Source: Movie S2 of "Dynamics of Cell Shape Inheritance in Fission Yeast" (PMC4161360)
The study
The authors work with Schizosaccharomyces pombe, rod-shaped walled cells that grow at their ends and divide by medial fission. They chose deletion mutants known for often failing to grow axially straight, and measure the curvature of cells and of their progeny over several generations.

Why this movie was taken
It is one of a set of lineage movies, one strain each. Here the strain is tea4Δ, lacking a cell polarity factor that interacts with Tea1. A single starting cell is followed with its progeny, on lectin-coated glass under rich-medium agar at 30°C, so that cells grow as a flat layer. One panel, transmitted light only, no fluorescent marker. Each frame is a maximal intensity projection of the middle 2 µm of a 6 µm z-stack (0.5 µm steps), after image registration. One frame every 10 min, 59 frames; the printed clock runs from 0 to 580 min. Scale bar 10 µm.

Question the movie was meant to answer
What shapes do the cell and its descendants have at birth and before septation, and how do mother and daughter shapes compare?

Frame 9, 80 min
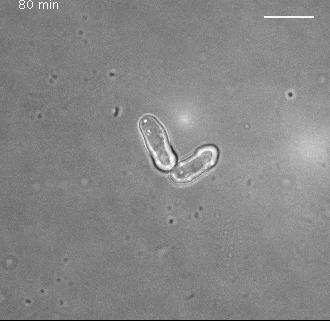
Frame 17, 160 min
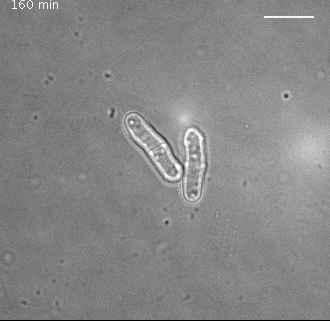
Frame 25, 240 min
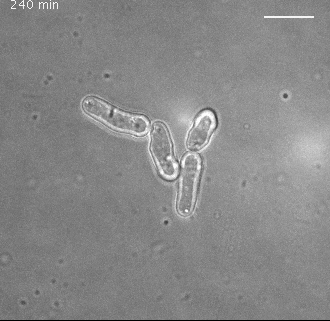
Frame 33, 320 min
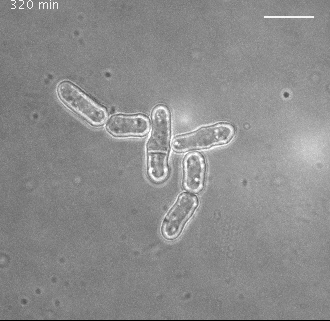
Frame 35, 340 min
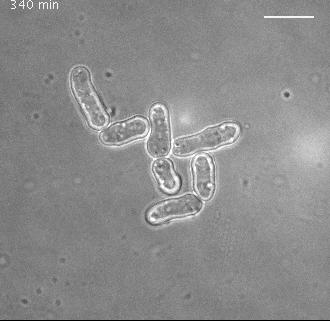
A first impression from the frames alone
Length at septation seems to rise with birth length, closer to adding a fixed length than to a strict size threshold. My notes read the long cycles of short-born cells as size control. The approximate lengths suggest something looser. Cells born at about 5.5-7 µm septate at about 14-15.5 µm. Those born at 8.5-10 µm septate at about 16-17 µm, and one born at about 11 µm reaches nearly 18 µm. Many therefore add about 7 µm, although the 5-6 µm indented cell adds about 9 µm and the upper left cell (11 to 16.5 µm) only 5.5 µm. Wild-type fission yeast is known as a strong sizer, with division length nearly independent of birth length. Tea4 is needed for cortical Pom1, which restrains Cdr2, so a weakened sizer is a plausible guess. Lop-sided division also widens the birth-size range, which makes the trend easier to see. Lengths are by eye, birth length depends on new-end rounding, and size may really be sensed as surface area, so a narrower cell could need to be longer.

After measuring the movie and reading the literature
Mutant yeast born longer also divide longer
In one family of fission yeast lacking the polarity protein Tea4 (21 complete cell cycles), cells born longer also tended to divide longer, so each cycle erased only about half of a birth-length difference, but nothing here shows that losing Tea4 is the cause.

What cannot be told comes first: whether losing Tea4 causes this. The wild-type lineage gives slope 0.01, but its 18 cells are born within a narrow range and the interval is -0.70 to 0.72; the difference between strains is not significant. The needed controls, wild-type cells of equally varied birth length and many tea4Δ lineages, are not in these movies.

Fission yeast is the textbook cell that divides at a set length: long-born cells should grow little, short-born cells much. The first reader suspected that tea4Δ cells instead add a roughly fixed length. I followed all 21 complete cycles of the one tea4Δ lineage and read tip positions by eye, unblinded, on straightened strips, after automated fits had failed.

A trend is there. Septation length rises with birth length, slope 0.47 (0.27-0.67). It holds with a second definition of birth (0.53), in the 14 cells born early enough that all finished (0.42), and in 9 of 9 complete sister pairs; resampling and added noise keep it. My means match the paper's Fig 1F. But added length falls with birth length (-0.53): behaviour lies midway between sizer and adder, not closer to adder. Inside narrower birth ranges the slope is often unresolved and varies from -0.24 to 1.12.

The pom1Δ lineage gives 0.91 (0.31-1.50) from 11 cells, with 4 of 5 sister pairs in the same direction. The authors' tip1Δ lengths give 0.37, not distinguishable from zero. An ordinary rival is an imprecise sizer with a minimum cycle time, which makes long-born cells overshoot. Cells born under 9 µm septate at a flat length, and simulated floors of 90-100 min give 0.33-0.47. Against it, an 80-min floor does not suffice, some cells finished in 80-90 min, and cells with cycles over 100 min still show 0.50. A floor may explain part of the slope. Width was too noisy to say whether surface area is held constant.

The paper plots mean lengths, but I found no relation between birth and septation length in what I opened. The nearest opened paper reports two regimes in cdr2Δ; others report wild-type extension slopes of -0.7 to -0.8 and weaker mutants, and that Pom1 and Cdr2 mutants keep homeostasis. What is left as new is one slope, from one tea4Δ lineage: a new case of a known kind.

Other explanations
1. Tea4 loss weakens the Pom1-Cdr2 sizer (reader's guess). For: slope above the published wild-type, whose extension slope of -0.7 to -0.8 equals 0.2-0.3 on this plot; pom1Δ movie also high. Against: that published value reaches or nearly reaches my lower confidence limit (0.27); no significant difference from wild-type in this study (t=-1.46); Pom1 and Cdr2 mutants are said to keep homeostasis. Untested: no Pom1 or Cdr2 signal. About 0.25.
2. Pure adder. Against: added-length slope -0.53, CI excludes 0. About 0.03.
3. Strict sizer with noise and no floor. Against: simulated P=0.001, under an assumed 0.5 µm noise. About 0.03.
4. Measurement or selection artefact (unblinded reading, focus-dependent edge, new-end rounding, 10-min frames, unfinished slow cells). Against: two birth definitions, completed-only subset, sister pairs and added noise keep it. Not excluded: reader bias, since no automated measure succeeded. About 0.05.
5. Surface area or volume is sensed. Widths 4.2±0.4 µm, within-cell spread up to 1.7 µm at septation, uncorrelated with birth length (0.18) or septation length (0.04); area slope 0.77±0.22 SE shares its noisy width on both axes. Test needed, not achieved: cannot tell.
6. Family effects or time trend. Against: present within sister pairs; 0.48 after adjusting for birth frame.

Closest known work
- Nearest, PMC6345630 (Facchetti 2019), opened by keyword, a check: birth-versus-increment plots; wild-type near -1; cdr2Δ two regimes, -0.6 for short-born and -0.3 (closer to adder) for long-born. Same kind of result; different gene, fluorescence-free lineage here, far smaller sample here.
- PMC7888708 (Scotchman 2021), opened by keyword, a check: wild-type extension slope -0.7 to -0.8, mga2Δ -0.066, cid12Δ -0.46 (mine -0.53). Passages returned do not report tea4Δ.
- PMC6555594 (Gerganova 2019), opened by keyword, a check: mean division length in tea4Δ against mid-cell Pom1; says Pom1 and Cdr2 mutants keep homeostasis. No birth-to-division regression for tea4Δ in the passages returned.
- PMC6488275 (Patterson 2019), opened by keyword, a check: probabilistic sizer, simulated Fantes slope -0.85.
- Wood and Nurse 2013 (pom1Δ homeostasis): not opened; the id tried was not in the collection; known only as cited in checks.
- PMC6524964 (Allard 2019): abstract only.
Left as new: only the birth-to-septation slope for one tea4Δ lineage.

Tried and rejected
Ridge threshold segmentation and two capsule fits locked onto the wrong ring or drifted off cells; automatic tip picks were often wrong at cell contacts. None entered the regressions. Width was too noisy to test surface area. Wild-type and pom1Δ were also read by eye: wild-type used halo-to-halo minus 0.8 µm, and leaving out five unclear cells gives -0.02 (-0.91 to 0.87); pom1Δ births are septum-based, and leaving out one tilted cell gives 0.86 (0.16-1.55). Absolute lengths are therefore less comparable between strains than slopes. A breakpoint near 9 µm was rejected as a finding: cut points were post hoc and the slopes change with them.

